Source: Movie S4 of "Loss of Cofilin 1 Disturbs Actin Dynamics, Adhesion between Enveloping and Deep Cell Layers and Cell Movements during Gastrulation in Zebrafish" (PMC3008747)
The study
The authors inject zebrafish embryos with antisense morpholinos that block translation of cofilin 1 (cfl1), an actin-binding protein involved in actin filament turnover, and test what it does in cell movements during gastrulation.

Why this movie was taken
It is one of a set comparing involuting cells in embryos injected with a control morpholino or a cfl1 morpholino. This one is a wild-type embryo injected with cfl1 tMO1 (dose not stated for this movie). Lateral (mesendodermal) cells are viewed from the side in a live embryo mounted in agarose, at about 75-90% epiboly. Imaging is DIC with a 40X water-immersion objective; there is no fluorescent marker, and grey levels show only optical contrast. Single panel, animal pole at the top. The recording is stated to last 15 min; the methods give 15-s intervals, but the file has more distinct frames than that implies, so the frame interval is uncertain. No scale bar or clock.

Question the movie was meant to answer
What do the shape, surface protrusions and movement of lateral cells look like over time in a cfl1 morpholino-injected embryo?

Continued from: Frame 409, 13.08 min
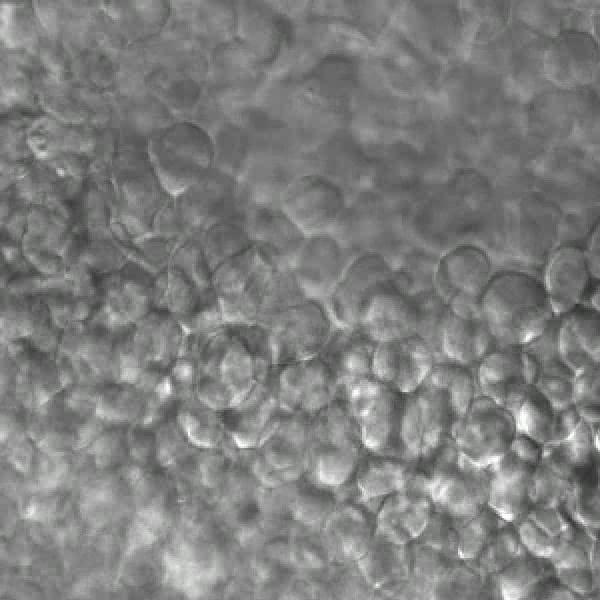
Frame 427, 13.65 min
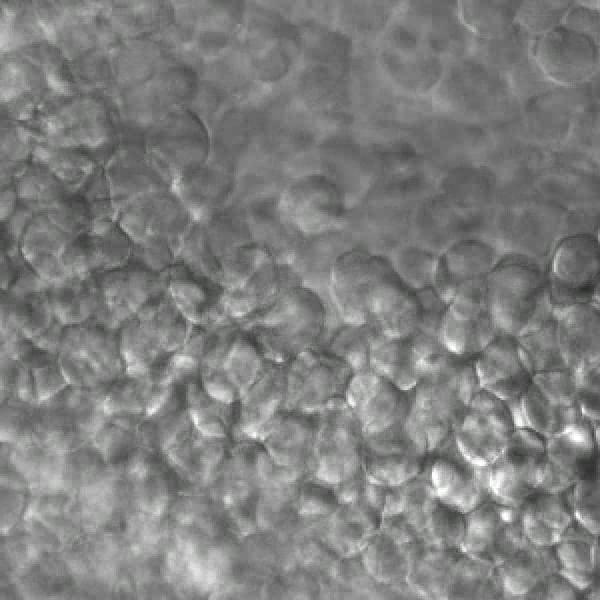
The mesendodermal cells advance animalward by about a tenth of a cell diameter both in the crowded marginal group and along the former gap border, while pressing back into angular contact. A rounded marginal cell with a side cap becomes diamond-shaped by about 13.46 min, with straight, sharply defined edges. Its granular neighbour stays in place but narrows from round to oval. Adhesion and crowding acting on a tensioned cortex could explain both. The small sphere between them loses its separate outline by about 13.4 min; it may be a retracting bleb, but surrounding cells lose focus then too.

The nested outlines give way to one compact, angular cell by about 13.46 min, supporting stacked cells whose overlap changed. Beside it, a smooth oval cell expands toward the border. The teardrop cell keeps its marginal point until about 13.3 min, then fades to an arc, so release cannot be told from defocus; its rounded front nevertheless gains about another fifth of a diameter. One oval border cell rounds and rises slightly without a visible lamellipodium, while the isolated round cell farther animalward does not join this advance.

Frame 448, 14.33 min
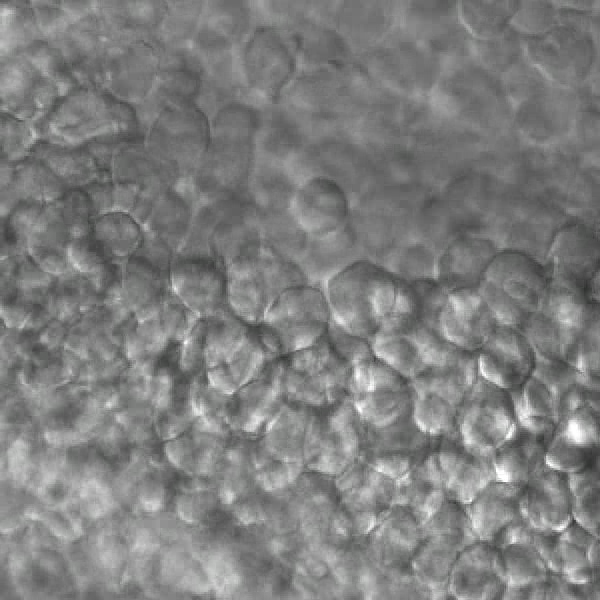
The mesendodermal cells make one of their clearest collective steps toward the animal pole: nearly all of the crowded marginal group moves, by about a sixth of a cell diameter, while still swapping rounded and angular shapes. The granular cell, stationary before, is carried about a fifth of a diameter animalward. Crawling by small protrusions, or pushing by cells behind, could drive this; no broad lamellipodium is visible.

At the former gap border, a broad oval cell becomes polygonal with a blunt animalward corner by about 13.97 min and keeps it through 14.33 min. Tension between adhesive contacts could produce this. The round profile that sharpens against it is probably an overlapping cell or a nucleus coming into focus.

In the crowded marginal group, the diamond-shaped cell keeps its straight edges until about 14.10 min, then becomes a smooth oval, so its angularity was reversible. Beside the granular cell, a long indistinct profile gives way to a compact rounded cell by 14.23 min, through rounding or changing overlap.

Fine spikes beside one border cell could be filopodia or neighbouring edges. The isolated round cell in the former gap sharpens but barely moves. Focus is still shifting, and this embryo alone cannot tie the behaviour to cofilin loss.

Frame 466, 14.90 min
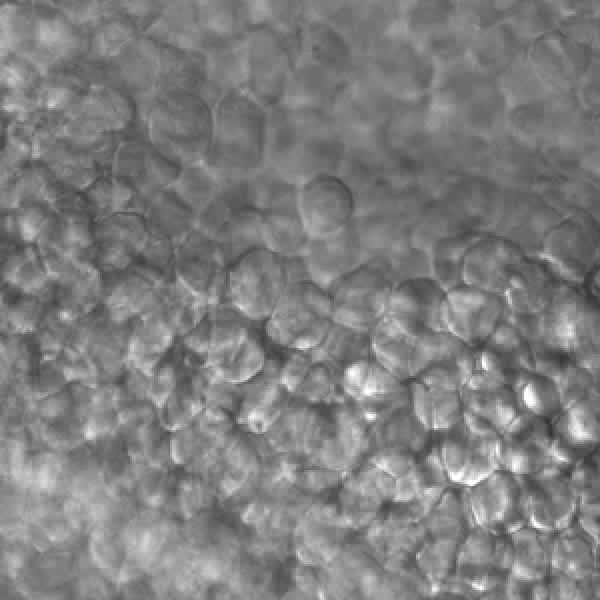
The mesendodermal cells go on reshaping against neighbours while the crowded marginal group advances animalward by about another tenth of a cell diameter. In that group, a small rounded cell gains a straight animal-side contact by about 14.62 min and is nearly square by 14.90 min, meeting its neighbours at sharp corners. Adhesion and crowding acting on tensioned cortices would produce this, so these cells can still build firm contacts. Marginal to it, a cell tapering animalward at 14.71-14.81 min becomes broad and blunt by 14.90 min, through rounding or changing overlap.

At the former gap border, the polygonal cell flattens and loses its blunt corner without a lamellipodium having spread from it. The round profile beside it now has its own outline, favouring an overlapping cell over a nucleus. One of the spikes noted earlier is still visible at about 14.5 min; by the end none is distinct, and defocus prevents calling this filopodial retraction.

The isolated round cell stays nearly in place. Within a minute shape change is more obvious than travel, but the small steps have added up: cells of the marginal group have gained roughly one to two cell diameters since the start. Attributing either behaviour to cofilin loss needs the control.

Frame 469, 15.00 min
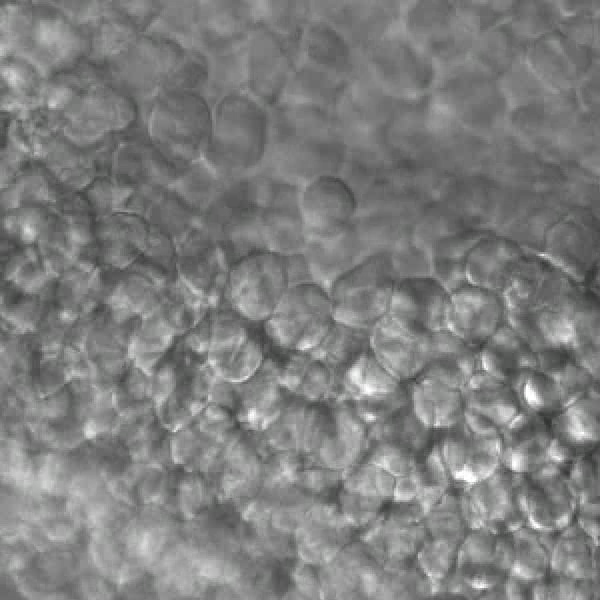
The mesendodermal cells make no measurable headway in this last, single-frame step; they only adjust their outlines. In the crowded marginal group, the nearly square cell already looks rounder, its corners softened although it still touches the same neighbours. At the former gap border, an angular cell also becomes almost circular. Cortical tension briefly outweighing contact tension could do both, but one frame cannot separate this from a small focal shift, since a large cell on the marginal side loses its crisp outline at the same moment. The square cell's contact is therefore weaker evidence of firm adhesion than I suggested at 14.90 min.

The isolated round cell stays put, and no lamellipodium appears. The movie ends with cells that still deform, touch and, as a group, have moved slowly but persistently toward the animal pole. Cofilin knockdown in this embryo has thus not abolished migration; whether it has slowed it or changed the protrusions that drive it needs comparison with controls.

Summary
Lateral mesendodermal cells normally leave the margin by combining actin-driven protrusion, cortical contraction and adhesion; cofilin 1 supports this by recycling filaments. In this morpholino-injected embryo the cells are mostly rounded or oval and stay deformable, repeatedly switching between round, teardrop and angular shapes, probably as cortical tension and neighbour contact alternately dominate. Several apparent blebs prove better explained as overlapping cells: the domes at 4.13 min do not retract, and the egg-shaped profile at 6.15 min resolves into overlapping cells by 7.02-7.79 min.

The crowded marginal group advances slowly but persistently, by roughly one to two cell diameters over the movie and faster after about 5 min. Each note's interval adds only about a tenth of a diameter. Faint cells on the animal side drift the other way, by about half to one diameter. Opposite movement excludes simple embryo drift and suggests a second layer, probably epiblast undergoing epiboly.

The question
The movie answers partly. Shape is clearest: rounded cells become angular where pressed together, reversibly. Protrusions are sparse: a thin, filopodium-like process stands on one border cell from about 7.2 to 9.7 min, a flat-looking extension appears at 8.65-9.04 min, and spikes near 14.0-14.5 min could be filopodia. No bleb cycle and no broad lamellipodium is certain. Movement continues toward the animal pole, so migration is not abolished.

In the matching control-morpholino movie, cells also look round, press together and move animalward, but cells at the animal edge show clear spikes and flattened, sharply lit fronts, and one small dome forms and vanishes within a few frames. Such fronts are less evident here. With one embryo each and different focus, this is only a hint of weaker protrusion. Speeds cannot be compared: this file holds 157 different images, which at 15-s spacing would last about 39 min rather than 15, so all rates are uncertain.

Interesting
First, two layers slide past each other, the mesendoderm advancing while overlying cells move marginward. I am confident of the opposite motion, less of the layer identity. Three-dimensional nuclear tracking would settle it.

Second, the leading border cell gains about one diameter between 9.6 and 13.7 min with a round head and a tapering rear, and from about 12.5 min the rear follows. No lamellipodium leads it. It may pull on a contact out of view or be pushed by followers. The advance is clear, the mechanism is not; membrane and F-actin reporters, and laser cutting of the rear, would test it.

Third, few convincing blebs appear. Elsewhere, zebrafish mesendoderm alternates runs with actin-rich protrusions and tumbles with more blebbing (PMC5010735). In confined melanoma cells, losing cofilin 1 softened the cells, and losing it together with ADF made blebs smaller (PMC8253594), so a stiffer, more blebbing cortex should not be assumed here. Labelled membrane and cortical actin in morphant and control cells would decide.

